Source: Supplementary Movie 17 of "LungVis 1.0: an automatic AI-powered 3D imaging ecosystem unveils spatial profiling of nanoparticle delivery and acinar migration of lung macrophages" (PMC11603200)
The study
The authors deliver fluorescent melamine resin nanoparticles (about 0.47 µm across) to mouse lungs as liquid or aerosol, map where they lie, and study how they interact with lung macrophages.

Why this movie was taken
It is the ex vivo part of the live imaging. MacGreen mice (CSF1R-EGFP, GFP throughout the mononuclear phagocyte system, including macrophages) received particles by intratracheal liquid instillation and were killed immediately afterwards. Living lung tissue was then kept at 37 °C and 5% CO2 and imaged. Green is GFP; magenta is taken to be the particles. Single panel; each frame should be a maximum projection of a z-stack. The paper used both light-sheet microscopy of lung cores and confocal microscopy of lung slices; which one made this movie is not certain. The printed clock runs from 00:00:00 to 17:30:00 (h:min:s) over 71 frames, about 15 min apart (the methods say 20 min). Scale bar 10 µm.

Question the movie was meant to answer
How do GFP-positive cells, with or without particles, behave over many hours in living lung tissue?

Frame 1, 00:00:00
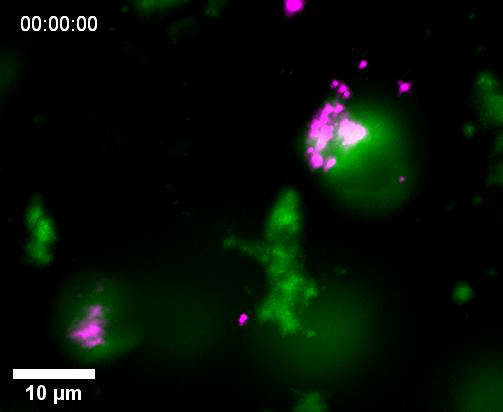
This is the air-space lining of a mouse lung, kept alive as explanted tissue, with its phagocytes reported by CSF1R-driven GFP. Macrophages bind inhaled particles, engulf them by actin-driven phagocytosis and hold them in phagolysosomes. In living mice alveolar macrophages crawl within and between alveoli (PMC12594175), while others sit anchored to the epithelium (PMC12890529). Melamine resin resists digestion, so the particles should also mark where cargo goes. The movie asks how loaded and unloaded cells behave without blood flow, breathing or recruitment of new cells from the circulation.

Contact with particles is already well advanced at clock zero, probably because it continued while the tissue was being prepared. A rounded cell about 14 µm across, the size of an alveolar macrophage, carries many particles massed at one side: a compact clump over its GFP-bright cytoplasm, probably internalised, and a crescent of separate spots along its edge that may still be surface-bound. A projection cannot settle which are inside. A dimmer cell nearby also carries a cluster. Between them, an elongated cell about 18 µm long with a thin side process and a broad, lobed foot bears no obvious particles. It could be a crawling macrophage or an interstitial mononuclear cell. GFP alone cannot decide, since monocytes, interstitial macrophages and even neutrophils carry Csf1r reporters (PMC5834790). Soft GFP hazes around its foot show that more cells lie out of focus. A few particles lie away from any visible GFP-positive cell and may still be available for capture.

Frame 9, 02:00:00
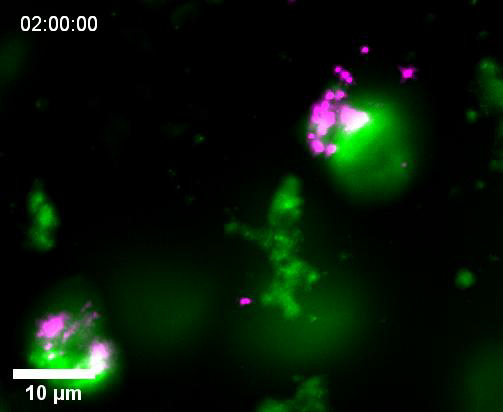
The loaded macrophage that looked dim at the start is the active cell. It shifts about 5 µm sideways within the first hour, then turns back and moves away from the small GFP-positive body beside it, elongating between 01:15 and 01:45. Its particles travel with it and rearrange inside its outline: one cluster loosens into streaks, then gathers into two clumps at opposite sides by 02:00. This favours internalised cargo, probably phagosomes carried by the cytoskeleton and displaced as the cell reshapes. Its sharp GFP rise probably reflects movement toward the focal plane, not new expression. A second cell arriving beneath it, or early division, could also explain the two clumps.

The other loaded cell stays put. Its crescent and the outlying particles keep their spacing, with no clear new uptake, so some may be stuck to tissue. The elongated cell also keeps its position and side process, which weakens the crawling interpretation and fits a sessile, perhaps interstitial, cell.

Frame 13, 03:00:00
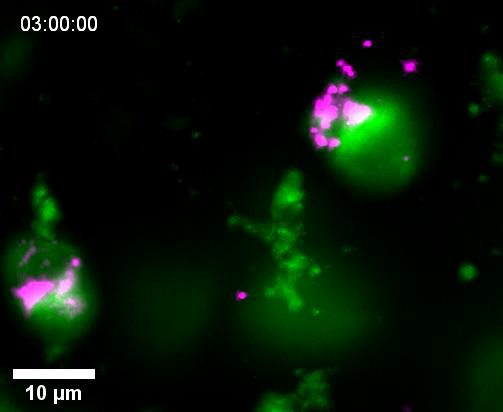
The mobile loaded macrophage reverses again and crawls toward the small GFP-positive body it had left. It rounds up by 02:30, then broadens and sends its front forward, advancing about 7 µm between 02:15 and 03:00. By 02:45 a narrow tail lies opposite the direction of travel, as expected if the rear is pulled in by actomyosin behind an actin-driven front. The front now overlaps the body's lower end, though a projection cannot prove contact, and the body keeps its shape.

All the cargo stays inside one outline, so the earlier suggestion of division or a second cell looks unlikely. The particles break into scattered groups by 02:45, then reappear as one large clump beside a smaller one. Probably phagosomes spread as the cell flattens and regroup as it shortens, although shifting depth could exaggerate both changes.

The other loaded cell and the elongated cell hold their positions, so carrying particles neither prevents crawling nor ensures it.

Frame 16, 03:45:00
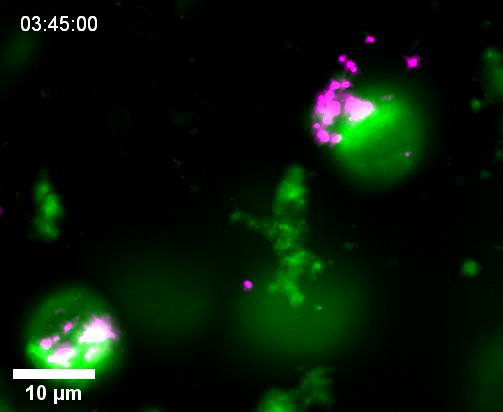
The mobile loaded macrophage reverses a third time. After stretching at 03:15 with its front still over the small GFP-positive body, it withdraws about 7–8 µm by 03:45, rounding up as it goes. It retreats along the narrow process I called a tail: that process probably stayed anchored and became the new front, or pulled the cell body back once the other side let go. Repeated swaps of front and rear suggest local searching without a lasting directional cue. The body keeps its shape and retains no visible particles, so nothing indicates engulfment or cargo transfer.

The cargo breaks into streaks while the cell is stretched and regathers into compact clumps as it rounds, a second match between shape and cargo that strengthens the idea of phagosomes carried by the cytoskeleton.

The other loaded cell and the elongated cell stay put. The single particle beside the elongated cell wobbles by about a micrometre, after a jump of roughly 2 µm and back around 02:15, so it is probably only loosely held.

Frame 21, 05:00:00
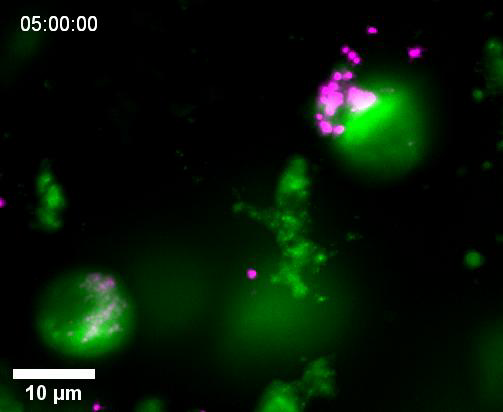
The mobile loaded macrophage pauses its crawling and stays round, while its interior keeps moving. Allowing for a slow drift shared by the whole tissue, it shifts only about 2–3 µm over 75 minutes. Its cargo goes from compact clumps to one main clump with streaks reaching the opposite side by 04:15, then to two groups joined by a faint arc at 04:45, and finally to a fine, dispersed band. The arc skirts a particle-free region, perhaps the nucleus or a large vacuole. Phagosomes are probably being redistributed by the cytoskeleton. Which tracks they use is open: other work found that small phagosomes of about 1 µm go back and forth and depend largely on actin, while larger ones are drawn in by dynein on microtubules (PMC5719076). Cell rotation or a depth change could also produce the dimmer, spread pattern. Clumps dispersing in a round cell weakens my earlier idea that cargo regathers whenever the cell rounds.

The other loaded cell and the elongated cell hold their relative positions. The single particle beside the elongated cell moves about 2 µm by 04:15, then returns, suggesting a flexible tether rather than uptake.

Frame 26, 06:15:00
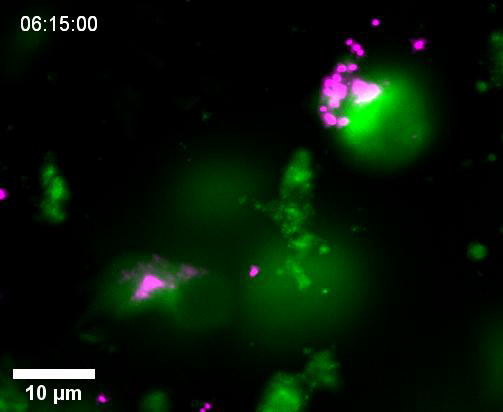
The mobile loaded macrophage ends its pause and crawls away from the small GFP-positive body, toward the elongated cell. It polarises slowly first, becoming oval by 05:30. At 06:00 a dim lobe extends from its side, and by 06:15 the cell body has followed, covering roughly 5 µm in that last step. A faint tail and a small GFP-positive patch remain behind where nothing was visible before, probably a retraction fibre still stuck to the tissue. Push first, then pull fits actin protrusion followed by actomyosin contraction of the rear. The lobe overlaps a hazy, deeper GFP signal already present, so the true front is uncertain.

The cargo gathers on the future leading side by 05:30. At 06:00 a clump sits at the base of the lobe while fine strands span the old body, and most then regroups as the cell advances. Phagosomes probably follow the repolarising cytoskeleton.

Other out-of-focus GFP signals shift near the elongated cell, so more cells are moving at other depths. When the haze over its foot lifts at 05:45, the broad, lobed foot stands out clearly. At 06:15 the haze is back, the foot looks narrow and the side process fainter and more beaded, so these changes are masking rather than retraction. The other loaded cell stays put.

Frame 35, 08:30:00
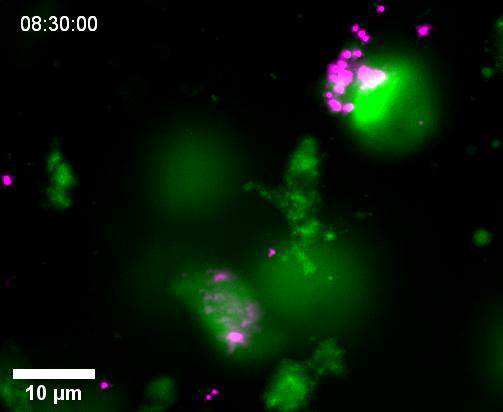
The mobile loaded macrophage keeps crawling and makes its first contact, in projection, with the loose particle beside the elongated cell. At 06:45 its pointed, cargo-filled front reaches that particle, which merges with the tip. By 07:00 the front has pulled back about 3 µm and the particle is free again, so nothing was taken up. Either the cell touched it and failed to engulf it, or the two lay at different depths.

The cell then turns, passing below the elongated cell and heading for the GFP-positive cells beyond. Corrected for tissue drift, it covers roughly 10 µm in 135 minutes, its longest run so far. A dim lobe keeps ahead of the body and a tapered rear trails from 07:45, so the lobe is probably its own leading edge, out of focus. The patch it left behind fades by about 07:30.

Its cargo stays one large clump until 07:00, then breaks up by 07:30. By 08:00 the particles edge a broad central region, probably the nucleus or a vacuole, and by 08:30 the brightest clump sits at the front. Phagosomes are probably spreading around that obstacle as the cell turns, though a depth change could contribute.

The supposedly single particle looks two-lobed at 07:30, so it may be a pair. It swings by 2–3 µm, which still fits a tether. The other loaded cell keeps its particle pattern, but its GFP-bright strip slowly widens, so its cytoplasm is not inert.

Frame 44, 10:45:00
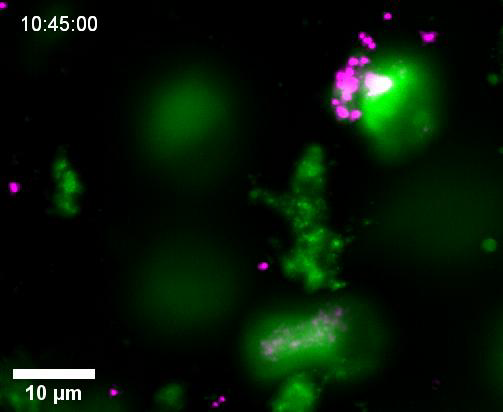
The mobile loaded macrophage finishes its long run and settles between the elongated cell and the GFP-positive cells beyond. Drift-corrected, it covers roughly 9 µm: slowly until 09:30, then fast to 10:00. After that it barely advances and stays stretched over about 18 µm, as if adhesions were holding both ends while its push and pull balance.

Its cargo collects centrally with a bright clump by 09:15, splits into groups near opposite ends at 10:00, then forms a band along the cell's long axis. Phagosomes probably line up along the stretched cytoskeleton. One outline persists, so division again looks unlikely.

Its cargo passes within about 3–5 µm of the loose particle pair without taking it; depth may separate them.

The elongated cell's broad, lobed foot comes back into view, first at 08:45 and then lastingly from about 10:00, as a deeper cell beside it moves away. Its fine structure matches the foot seen at clock zero, so this is unmasking, not protrusion, and the cell stays sessile. Some of the dim “leading edge” I described may have belonged to that deeper cell. Another deeper cell shifts back and forth.

The other loaded cell keeps its particles in place but reshapes: by about 09:30 its round outline has become angular, with its GFP-bright strip beside the clump extending downward. It is probably alive and remodelling without crawling.

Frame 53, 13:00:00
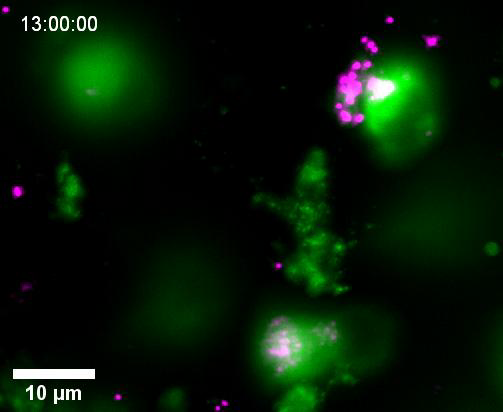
A deeper macrophage now becomes the main crawler, moving away from the elongated cell and past the small GFP-positive body near it. It edges the other way and elongates by 11:00, then reverses and covers roughly 13 µm by 13:00, averaging about 7 µm per hour. It brightens on the way, probably rising toward the focal plane. A small particle cluster shows inside its outline at 11:45 and again at 12:45 and 13:00, so apparently unloaded deep cells may carry cargo that defocus hides. The GFP specks in its wake lay there before it passed, so they are fixed tissue debris rather than fragments it shed.

The mobile loaded macrophage stays in place and keeps its full length of about 18 µm, but redistributes its contents. At 11:30 its cargo band collapses, shifting more than 3 µm in 15 minutes into a broad mass at one end, where the GFP also concentrates, and the other end becomes a dim lobe. A small particle group near the base of the lobe comes and goes, clear again by 12:15. Since the outline does not shorten, this looks like internal polarisation, with cytoplasm and phagosomes drawn to one end of a still-spread cell.

The loose pair swings about 2 µm toward this cell at 12:00, then back, and afterwards looks like one spot: perhaps end-on, or one particle lost. No capture is visible. The other loaded cell and the elongated cell stay put.

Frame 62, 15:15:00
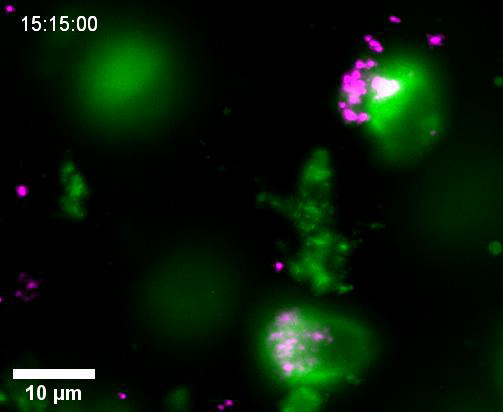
The mobile loaded macrophage gathers itself in without crawling. Its dim, particle-free lobe reaches furthest around 13:15–13:45, then pulses in and out by about a micrometre and has shortened by roughly 2–3 µm at 15:15. A thin GFP rim around a GFP-poor interior, visible by 14:00, is brighter by then. This is probably intermittent actomyosin contraction of an unattached lobe, with a slight rise toward focus. Freely diffusing GFP usually also fills the nucleus, so that interior is more likely a vacuole or thin, out-of-focus cytoplasm. The cargo joins across the cell, then loosens into separate clumps and rows that still avoid most of the lobe.

The deeper macrophage ends its run and drifts back about 2–3 µm, reshaping repeatedly. Its particles are lost from view by 13:15, probably by leaving focus. A faint speck within its outline at 14:45 may be the same cargo or a particle fixed in the tissue.

The loose pair swings by 2–3 µm and looks elongated again at 13:45, favouring an end-on view earlier over loss of a particle. A scattered particle group without obvious GFP sharpens near the small body, probably by changing depth. The other loaded cell and elongated cell stay put.

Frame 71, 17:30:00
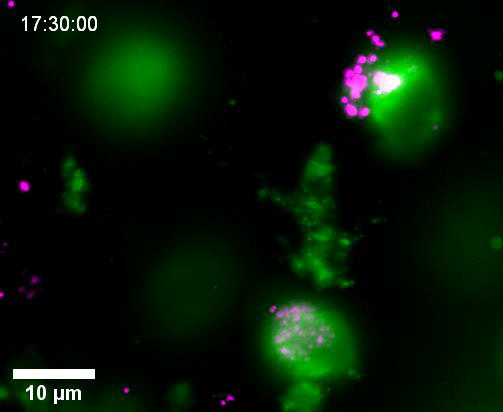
The mobile loaded macrophage pulls in its lobe and rounds up, shortening from about 16 to 13 µm, while the loose particle pair reaches its rim. Until 16:00 its cargo lies in rows along the cell's long axis. By 16:30 the lobe is blunt and evenly filled with GFP, and by 17:30 the cell is compact, its cargo split into small grains on one side. Probably contraction thickened the lobe and disrupted the rows of phagosomes. The dark interior's disappearance favours thin, defocused cytoplasm over a vacuole.

The pair jumps about 5 µm between 16:30 and 16:45 to overlap the cell's rim. By 17:00 it has sprung back about 3 µm and shows as a single dim spot just off the rim, and it ends as two spots at the rim. Its tether probably stretched or broke. A fine macrophage process may have pulled on it, though none is visible. This is the second apparent contact, after the brief one at 06:45, but the first that persists. Engulfment is not shown.

A deep cell on the far side of the elongated cell shifts by several micrometres. The elongated cell and the other loaded cell stay put, so motility differs between cells for the whole 17.5 hours.

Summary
Macrophages in this explanted lung tissue keep crawling, reshaping and carrying particles for 17.5 hours without blood flow or breathing. One loaded macrophage dominates. It goes back and forth beside a small GFP-positive body until 03:45, then pauses and stays round until 05:00. From about 05:30 it crawls under the elongated GFP-positive cell, mostly arriving by 10:00, a net move of roughly 23 µm after drift correction. It stays spread over about 18 µm there while its cargo collects at one end (11:30), then pulls in a lobe (13:45–17:30) and rounds up to about 13 µm. Its particles travel with it, repeatedly clumping, streaking and spreading. This fits internalised phagosomes moved by the cytoskeleton, though neither is labelled. A loose particle pair meets its front briefly at 06:45, is free again by 07:00, and reaches its rim at 16:45–17:30. A deeper macrophage crawls about 13 µm between 11:00 and 13:00. The other loaded cell, probably also a macrophage, reshapes slowly without leaving its place. The elongated cell, perhaps interstitial, keeps its position, process and foot throughout. I saw no division, cell-to-cell transfer or proven engulfment.

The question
The movie answers this partly. It clearly shows that a loaded cell can remain motile for many hours (compare 00:00, 03:45, 06:15 and 10:00), keeping its cargo throughout. Motility is intermittent and differs between cells: another cell associated with particles stays in place in every frame, as does the elongated cell without visible cargo. Carrying particles therefore neither prevents nor guarantees movement. The 23 µm run averages about 0.1 µm per minute, below the 0.5–1 µm per minute reported for alveolar macrophages in living mice (PMC12594175), but 15-minute sampling hides short back-and-forth paths. The movie cannot say whether particles change speed: few cells are in focus, and the deeper crawler, which shows particles at 11:45 and 12:45–13:00, may be loaded too. New uptake is unresolved, because both contacts are seen only in projection. GFP does not separate alveolar from interstitial cells.

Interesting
The stationary loaded cell's clump, crescent and one distant particle keep nearly the same spacing from 00:00 to 17:30, although its GFP-bright cytoplasm widens and its outline turns angular by about 09:30, seeming to recede from the crescent. The cell is therefore probably active, and many particles may be stuck to tissue rather than inside it, or held by an anchored, sessile macrophage (such cells are known, PMC12890529). The elongated cell and small body lose over a third of their GFP signal while this cell does not, perhaps bleaching without replacement in dying cells or remnants. Membrane dye, outside-only particle labelling and a viability dye would test this.

The mobile cell's cargo ends as small grains (17:30) after forming large clumps (03:45), while covering a similar width. Clusters of phagosomes may break apart without dispersing through the cell; defocus could mimic this, so confidence is moderate to low. Volumetric imaging with a lysosome marker, nocodazole and an actin inhibitor would help.

The loose particle pair jumps to and fro by up to 3 µm for hours, escapes one contact, then jumps about 5 µm to the macrophage's rim. An elastic tether, perhaps mucus or surfactant, might delay capture. The movement is clear, the mechanism a guess. Membrane labelling, faster volumes and cytochalasin D would test it.

